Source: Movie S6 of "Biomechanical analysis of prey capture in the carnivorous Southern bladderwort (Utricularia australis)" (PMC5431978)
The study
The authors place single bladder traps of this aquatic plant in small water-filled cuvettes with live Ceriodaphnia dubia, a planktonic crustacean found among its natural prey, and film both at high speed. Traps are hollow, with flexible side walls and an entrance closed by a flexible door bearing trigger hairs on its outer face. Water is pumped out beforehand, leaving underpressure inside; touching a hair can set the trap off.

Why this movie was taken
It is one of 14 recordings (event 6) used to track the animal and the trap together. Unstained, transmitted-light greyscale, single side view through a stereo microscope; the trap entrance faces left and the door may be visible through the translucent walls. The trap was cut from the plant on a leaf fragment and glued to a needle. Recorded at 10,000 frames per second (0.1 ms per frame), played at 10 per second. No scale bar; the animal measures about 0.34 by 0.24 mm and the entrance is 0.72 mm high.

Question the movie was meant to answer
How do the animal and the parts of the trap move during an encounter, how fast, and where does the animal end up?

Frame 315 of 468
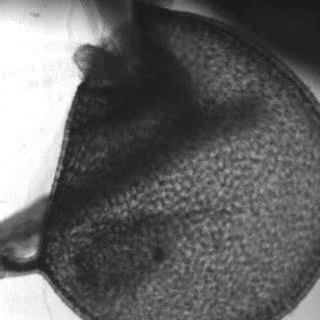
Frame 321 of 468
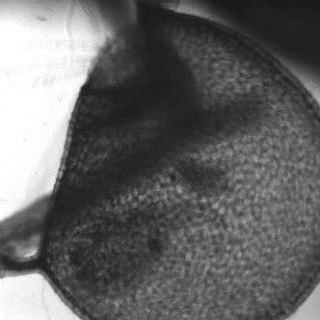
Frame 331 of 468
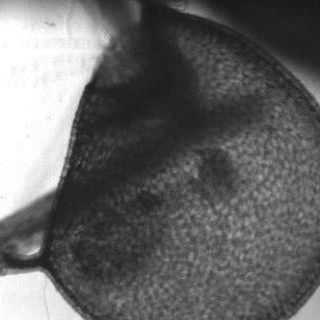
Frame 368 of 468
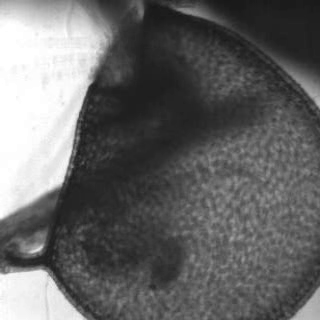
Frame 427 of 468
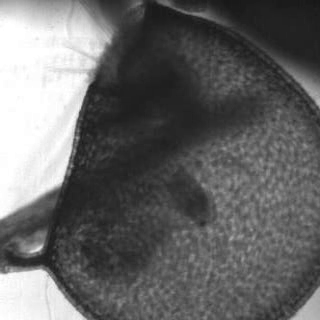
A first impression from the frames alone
Door appears to close in stages, with an intermediate state held for several milliseconds. Seen: the entrance margin is smooth at frames 347-361. By 368 a fuzzy tuft is back at the lower rim, and a brighter wedge sits low in the pale zone. This appearance holds through 374-414, long before the long hairs return at 427, when the wedge has gone. The tuft is also present before firing and missing from about 313. Known: the door buckles inward and reverts. Inference: the tuft belongs to the door edge or the soft sealing tissue at the threshold. It may return first, leaving the door half-reverted for roughly 5 ms before its main part snaps out. The pause may be a metastable fold, or residual inflow may hold the door. A partly closed entrance during internal circulation could also help retain prey.

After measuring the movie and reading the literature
Bladderwort door nearly stops, then snaps shut
In one bladderwort trap filmed in three captures, the door swung most of the way back, almost stopped for five to ten milliseconds, and then finished closing with a snap of under a millisecond; three other traps showed this weakly or only briefly.

A bladderwort trap fires when its door, domed outward, flips to a hollow shape and gives way. The reader proposed that the return journey has a stop on the way. In this trap the pixels support that. What cannot be tested comes first: the free edge of the door and the pressure are not visible, so the door's shape during the stop and its cause are inferred.

I aligned the entrance to the collar below it and followed the inner edge of the pale zone, which I take to track the door. After firing, the edge moves back until about frame 360, creeps for roughly 5 ms, and from 418 to 424 covers the remaining distance at roughly 15 to 36 times the creeping speed, depending on row and cut-off. The bright wedge rises as the creep starts and vanishes with the snap. The tuft returns near the start of the creep. Compression keyframes every 12 frames cannot give this sequence.

It repeats clearly in S13 and S14, with dwells of about 7.5 and 9.7 ms. These are the same trap, so the count is 3 of 3 events but one trap. Three other traps are weaker: S7 and S2 show a late step in one of three rows, and S4 at most a millisecond. A clear dwell is therefore present in 1 of 4 traps, and I make no claim for the species.

The best reading is that the door returns still buckled and unbuckles late. A similar wedge occurs before opening, when the door is known to be buckled. Inflow is a weak sole cause, because wall texture in S13 and S14 is almost still throughout the dwell, although S6 sways until about 405 and prey keeps drifting in the published traces. Threshold friction or slow tissue relaxation remain possible. The tuft may be entrance glands rather than door edge. A role in retaining prey is untested.

The source paper says re-closure is the inverted sequence, ending convex (Fig. 1), but gives one time, 10.1 ms here, and one undivided bar (Fig. S5; likewise S11 and S12). Its Discussion calls the sequence homogeneous. The nearest known paper, a 2015 review, already describes reclosure by unbuckling with hair unfolding. What is left as new is the measured creep and snap in one trap. The original 2011 kinematic and modelling papers were not available and may show it.

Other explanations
1) Residual inflow or pressure difference holds the door. For: S6 sway until ~405; prey still drifts during the dwell in the published traces for S6, S13 and S14, and the authors allow streams after closure. Against: walls are almost still through the dwell in S13 and S14. Only in-plane wall texture was tracked, so a small inflow is not excluded. ~20% as sole cause.
2) Friction or mucilage at the threshold, then release. The review notes the edge must deform to pass the threshold (PMC4717191). Smooth acceleration argues mildly against sudden release. May be the cause of the delay; ~25% as a main contributor.
3) Smooth continuous return. Rejected for S6 (snap roughly 15-36 times plateau speed) and by shape for S13 and S14. Not rejected for S2, S4 and S7.
4) Tuft and wedge are appendages, focus or compression. Open for the tuft (~50%): entrance glands bent by inflow may spring back. It does not explain the separately measured edge motion.
5) Prey obstructs the door. No body seen at the entrance in S6, S13 or S14 during the dwell. ~3%.

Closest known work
Nearest: PMC4717191 (2015 review, opened). Same: door recloses by regaining its curvature, 'unbuckling and concomitant unfolding of the trigger hairs', in 0.5-300 ms, by its own reset force, often slower than opening. Left as new: a measured creeping dwell and final snap in one trap's closures.
PMC5431978 (source, opened): same movie, inverse sequence and total time; no substages.
PMC5608911 (opened by word search): U. gibba closure 27.1 +/- 6.9 ms, door 'resets and regains its initial curvature'; no substages in the passages for this door type.
PMC3103537 (opened by word search): door buckling and pressure; no closure kinematics in those passages.
Vincent et al. 2011b and Joyeux et al. 2011 were not returned by the searches and not read; they may show unbuckling stages.

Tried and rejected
Against or inconclusive: S7 has a step (61.6 to 59.0 px, frames 168-174) in row 118, but only gradual change in row 108 and an unclear trace in row 95. S2 row 55 is nearly level ~84-104 then moves ~5 px by 114, while rows 65 and 72 barely show it. The S4 tracker gave gaps and jumps, so S4 rests on kymograph and frames only. My earlier count of S7 as a full repeat is withdrawn.
Whole-frame difference in the other movies was dominated by prey and keyframes. The tracker fails while prey crosses the entrance. Outer-wall outline tracking was unusable. S2 registration hit its search limit before ~frame 46. No movie without firing was available; pre-firing and post-snap baselines serve instead. S1, S3, S5 and S8-S12 were not opened (limit of five movies).

